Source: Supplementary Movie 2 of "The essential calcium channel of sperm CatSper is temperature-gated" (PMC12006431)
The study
The authors make patch-clamp recordings from mouse sperm taken from the cauda epididymis, to test how temperature, pH, spermine and capacitation (the final maturation of sperm, here done in a dish) affect CatSper.

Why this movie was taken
It is one of three motility movies, showing sperm that were non-capacitated, or capacitated for 45 or 90 min. This is the 45-min one. The sperm are wild type (CatSper1+/+), incubated in capacitation medium (HTF) at 37 °C and 5% CO2, then plated on a coverslip in high-saline solution. Transmitted light on a DIC microscope; single grey panel, no fluorescent marker. Recorded at 500 frames per second and played back at 100, so about 2 ms per frame if every recorded frame was kept. No clock or scale bar is seen in the first and last frames; temperature during filming is not stated. The paper names the midpiece (neck region) and the principal piece of the flagellum.

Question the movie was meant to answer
How do the flagella of wild-type mouse sperm move after 45 min of capacitation, in the midpiece and along the rest of the tail?

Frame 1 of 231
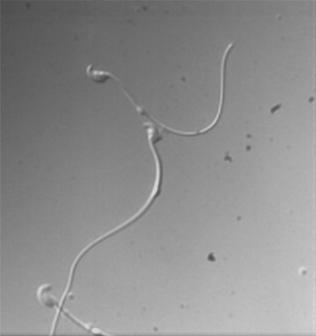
Three mouse sperm lie on the coverslip, each a motor built around a 9+2 axoneme. Dynein arms burn ATP to slide the microtubule doublets, and regulated sliding becomes bends that normally travel from neck to tip. Behind each hooked head is the midpiece, wrapped in mitochondria, then the longer principal piece, where CatSper sits in the membrane. From other work, capacitation raises flagellar pH and activates cAMP/PKA signalling. Alkalinization promotes CatSper opening, and the calcium that enters favours the deep, asymmetric bends of hyperactivation. The movie asks how far wild-type flagella have moved toward that beat after 45 min, and whether midpiece and principal piece bend alike.

The tails already hold different bends. The central sperm has an S-shape, with its midpiece arched one way and its principal piece curving back the other, while the upper sperm carries a deep, one-sided bend in its principal piece. The upper sperm's midpiece is blurred, so it probably lies at another depth. A small swelling sits about where midpiece meets principal piece in each cell, probably the annulus region with a retained cytoplasmic droplet. Curvature alone cannot separate an active beat from a fixed posture, nor show whether the heads are anchored.

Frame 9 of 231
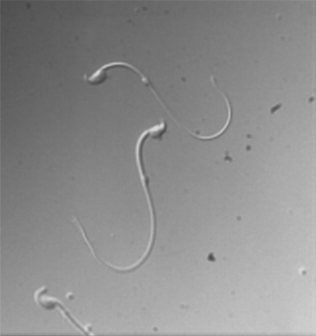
The central and upper flagella are actively beating, which rules out fixed postures. In the central sperm, a bend moves from the midpiece into the principal piece. The midpiece first straightens, then by about frame 7 arches the opposite way close to the neck, while the earlier bend deepens into a U farther down and the tip sweeps round toward the head's side. This fits dynein activity switching between opposite sides of the axoneme, with each new bend starting near the neck. The reversal fits inside these 16 ms if no frames were dropped, but a half-cycle cannot be timed until the new arch ends. The head swings sharply but hardly travels, so it is probably tethered, and the midpiece's bending force turns the head instead of propelling the cell.

The upper sperm's midpiece also arches and comes into focus as its proximal principal piece fades, so the earlier blur reflected a beat moving in depth, not a fixed position. Its deep principal-piece bend keeps the same direction. CatSper-driven calcium entry could favour such bends, but judging asymmetry needs a full cycle.

The lower sperm's head also turns and its neck shifts between frames 5 and 8, carrying its swelling out of view. Its unseen principal piece may be beating too.

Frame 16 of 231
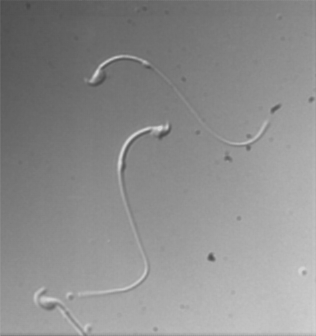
The central sperm is moving its newest bend from the neck down the midpiece. The arch that was tight at the neck now spans most of the midpiece, and its boundary with the opposite bend has moved past the annulus into the principal piece. This fits a wave of dynein switching travelling tipward. The older U is becoming a tighter corner in the distal principal piece, with nearly straight flagellum on either side; the thinner outer dense fibres and fibrous sheath there probably make it easier to bend.

The upper sperm's deep principal-piece bend also moves distally and opens as the tip swings away from the head, so it was not locked, whatever calcium may contribute to its depth. Its midpiece keeps its arch while broadening it. Midpiece and principal piece thus hold opposite bends in both cells, as parts of one travelling wave, over about 14 ms. The heads only rock, supporting tethering. A full cycle is still needed to judge asymmetry.

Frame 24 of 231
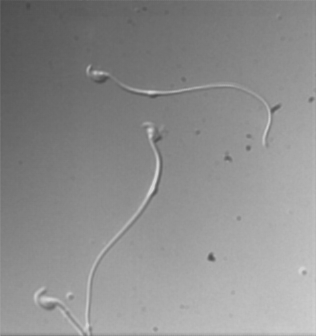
The central and upper sperm now start the return bend at the neck, as dynein activity probably switches back to the other side of the axoneme. Each midpiece straightens by about frames 19 to 20, then arches the opposite way from the neck outward. The arches that filled the midpieces have moved into the principal pieces. The upper sperm's has tightened into a distal hook, while the central sperm's is still broad, and the older distal bends are running off toward the tips.

The central head turns sharply but hardly travels, again fitting a tether. Its midpiece arch, begun at the neck by frame 7, lasted until about frame 19, so this half of the beat takes about 24 ms if no frames were dropped. The new arches are shallower but still growing, so asymmetry remains unproven. The lower sperm's head and visible midpiece hold still over these eight frames, so the turn seen before frame 9 is not a steady motion.

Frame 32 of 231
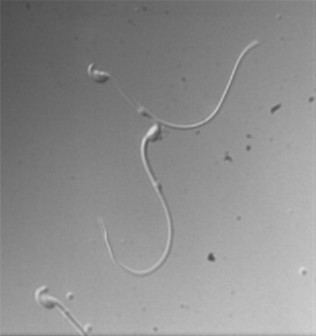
The central sperm completes its first full visible beat cycle: its neck has returned to the arch seen at frame 7. The opposite midpiece arch crosses the annulus by frames 27 to 28, leaving the midpiece almost straight. By about frame 30 the neck bends back, probably as dynein activity switches sides again. The cycle takes about 25 frames, roughly 50 ms or 20 Hz if no frames were dropped.

That cycle now shows asymmetry. The travelling bend deepens into a U in the principal piece, sweeping the tip headward as at frame 7, whereas the opposing bend ran off the tip still broad. CatSper-driven calcium entry could favour this, but one cycle in one cell cannot establish hyperactivation.

The upper sperm's midpiece bend likewise enters and deepens in its principal piece as the distal hook unrolls. Its midpiece straightens and fades, probably moving in depth, but has not reversed, so it lags. Its flagellum now lies against the central head, so contact may contribute to that head's sudden turn.

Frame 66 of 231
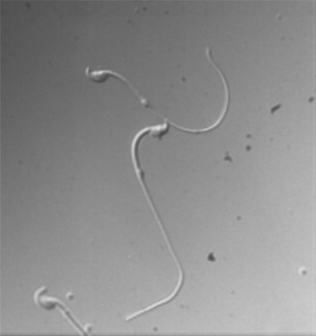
Both well-seen sperm repeat essentially the same wave, so their flagella are holding regular rhythms, but not the same one. The central sperm returns to its frame-32 shape by about frame 57, a cycle of 25 frames (50 ms or 20 Hz if no frames were dropped). The upper sperm needs until about frame 63, some 31 frames (62 ms or 16 Hz). Each axoneme is therefore probably paced by its own dynein.

The upper sperm now shows the midpiece reversal it lacked, and the asymmetry recurs in both cells. Each principal piece again forms its deepest U on the same side, while the midpiece's stronger arch, formed near the neck, points the opposite way. So bends are probably reshaped as they travel, through regional differences in dynein activity or stiffness. CatSper calcium could favour the U, but tethering could also distort the beat.

Both midpieces still bend both ways. The central head turns even with the neighbouring flagellum away, so contact is not required; its own midpiece probably drives the turn. The lower sperm's head turns at about frame 33, stays turned for some 12 frames and flips back by 47. This is probably the pull of a beating tail outside the field, or bending of its own midpiece.

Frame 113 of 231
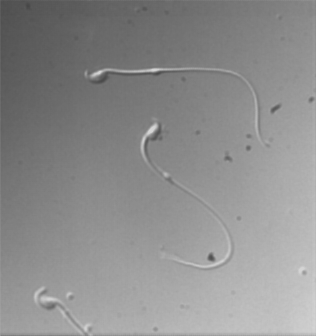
Both well-seen sperm keep the same neck-to-tip wave, but the central cell is now slowly spinning about its attachment. Averaged over each beat, its tail direction has turned by some 25 degrees in these 47 frames (about 94 ms if none were dropped), while the upper cell returns to the same orientation every cycle. An asymmetric beat on a loose tether would do this; tethered mouse sperm that cannot roll often spin about the attachment site (PMC4354980).

The upper cell repeats after about 30 frames (roughly 17 Hz), the central one after about 25 to 28, and at frame 113 the central cell is just past its frame-86 phase while the upper is just short of it. Their proximity therefore has not locked them together.

The central cell still sends its deepest bend into the principal piece on the same side, but the U reached near frame 86 is deeper than the one near 113. Bend depth thus varies between cycles, with no sign of progressive CatSper-driven deepening.

As its midpiece reverses, the central head swings well over a right angle and blurs, so it probably also tilts or rolls about its attachment. The upper midpiece and proximal principal piece fade in turn, suggesting that depth movement is part of its beat. The lower sperm's head turns again from about frame 91 to 108.

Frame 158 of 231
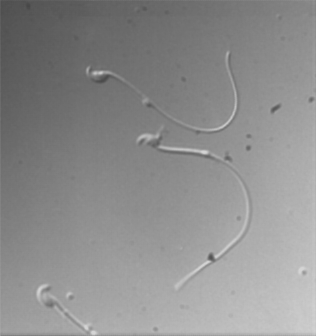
Both well-seen sperm are still running the same asymmetric neck-to-tip wave, so this interval shows steady beating and no progressive CatSper-driven change. The upper sperm repeats about every 30 to 31 frames and the central one about every 25 to 26 (roughly 16 and 20 Hz if no frames were dropped). The central cell gains several frames on its neighbour in one cycle, which strengthens the case for independent rhythms. It also keeps spinning about its attachment, by about 10 degrees per beat and in the same sense, as expected if each asymmetric beat leaves a small net torque.

The midpieces' stronger arches build slowly and release quickly. The central arch grows from about frame 135 to 143, yet is nearly straight by 146 to 147 and reversed by 150; the upper arch builds from about 127 to 139, then is almost gone by 143. Probably dynein loads the stiff outer dense fibres until it switches sides, and elastic recoil adds to the return.

The lower sperm's head and neck flip twice more, at about frames 124 to 138 and again from 153, each time bringing the swelling into view. The spacing of some 30 frames is close to a beat period, so its unseen principal piece is probably beating and rocking the head.

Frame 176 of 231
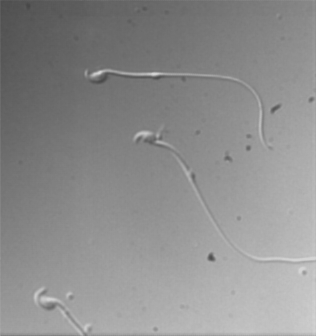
Both beating sperm run through most of one more cycle with no change in pattern, so these 36 ms (if no frames were dropped) show maintained beating, not further progress toward hyperactivation. The central midpiece's strong arch peaks near frame 167 and the upper one's near 170, about 25 and 31 frames after their previous peaks, matching the earlier periods. The central cell lagged its neighbour last cycle and now leads it, so their near-simultaneous arches reflect passing phases, not coupling.

The slow build and fast release recur: the central midpiece is straight by 173 and reversed by 176, while the upper one straightens between 170 and 176. During each release, the principal piece's deep bend runs off the tip and the tip whips over. Stored elastic strain may add to dynein's work along the whole tail.

The lower sperm's head turns and its neck now curves. Its midpiece may therefore bend actively, though unseen tail motion could still bend it passively.

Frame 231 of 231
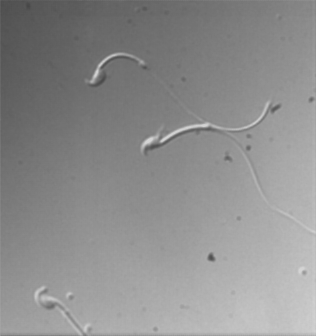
Both well-seen sperm end the movie with their wave intact, so this 45-min sample shows a stable, asymmetric beat over about 460 ms (if no frames were dropped) and no build-up toward hyperactivation. The upper sperm at frame 231 nearly repeats its frame-200 shape, a 31-frame cycle, while the central one repeats after about 26. The central strong midpiece arch peaks near 219, when the upper midpiece is almost straight, so unequal rhythms have pulled them well out of step. The central cell has also spun on, by about 20 degrees since frame 176, which brings its midpiece across the upper flagellum. The crossing flagella cause no obvious deflection and probably lie at different depths.

Both strong midpiece arches appear to bend away from the head's hook, and the deep principal-piece bend toward it; the cells are mirror images, probably lying on opposite faces. The bias therefore follows sperm anatomy, as expected of an asymmetric axoneme, though calcium's share needs the other time points or CatSper-null sperm.

The lower sperm's head and neck turn once more at about frames 190 to 203 and begin again near 230. This repeated rocking makes a beating tail outside the field likely, though it does not tell active midpiece bending from a passive pull.

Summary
Each well-seen sperm bends its tail when dynein slides the axonemal doublets, probably first on one side and then the other. Bends form near the neck and travel through the midpiece and principal piece to the tip. Times assume 2 ms per frame, about 460 ms in all. The central and upper sperm beat throughout on apparently tethered heads. The central sperm reverses its midpiece arch by about frame 7 and completes a cycle by frame 32. Over the whole movie its cycle averages about 25 frames (20 Hz) and the upper sperm's 31 (16 Hz). They slip in and out of phase, so each probably has its own dynein rhythm. The asymmetric wave persists to frame 231 without building toward hyperactivation. The central cell meanwhile spins about its attachment by some 80 degrees, while the upper one keeps its orientation. The lower sperm's head flips to and fro, often about 30 frames apart, so its tail outside the field is probably beating too. CatSper calcium could favour the asymmetry, but its action is not visible here.

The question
The movie largely answers it for two cells. After 45 min, both bend their midpieces and principal pieces as parts of one travelling wave. The midpiece bends both ways, with a stronger arch away from the head's hook (frames 16 and 66): in the central cell about 90 degrees, against about 50 the other way. It straightens or reverses as the deep principal-piece bend, directed toward the hook, moves tipward (frames 24 to 32, 158 and 176). The non-capacitated cell of the companion movie bends its midpiece only about 30 degrees either way, at about 13 Hz, and does not spin. The 90-min cell bends its midpiece deeply both ways at about 8 Hz. So the midpiece looks more flexible after capacitation, but one or two tethered cells per movie cannot represent the population. In other work, sperm lacking CatSper zeta, with reduced CatSper current, keep a rigid midpiece and proximal principal piece (PMC5362262). That makes CatSper calcium a plausible cause, untested here without CatSper-null sperm.

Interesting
1. The central cell spins about its attachment at a steady rate, about 10 degrees per beat or 200 degrees per second, while the upper one does not. Tethered mouse sperm often spin in a direction set by which face lies on the glass (PMC4354980), so an asymmetric beat probably exerts net torque; a firmer or second attachment could hold the upper cell. The spin is clear, its cause uncertain. Compare spin rate with measured asymmetry in many tethered cells.

2. The strong midpiece arch builds slowly and releases quickly (central cell, frames 135 to 150: about 8 frames from straight to peak, 4 back). Elastic strain in the outer dense fibres may add to dynein's return stroke, although internal friction in mouse flagella may be large and damp it (PMC8159377). The timing is fairly sure, the mechanism a guess. Vary medium viscosity, or model curvature with measured stiffness.

3. Bend bias follows the hook in mirror-image cells, with opposite signs in midpiece and principal piece. Different calcium supplies, dynein regulation or stiffness could cause this. After capacitation in raised calcium, most CatSper zeta-null sperm stay bent away from the hook, and the few that partly recover sometimes bend toward it (PMC5362262), so calcium may matter most for the hook-side bend. I am moderately sure of the pattern in two cells. Track free cells in three dimensions with calcium imaging, with and without CatSper.

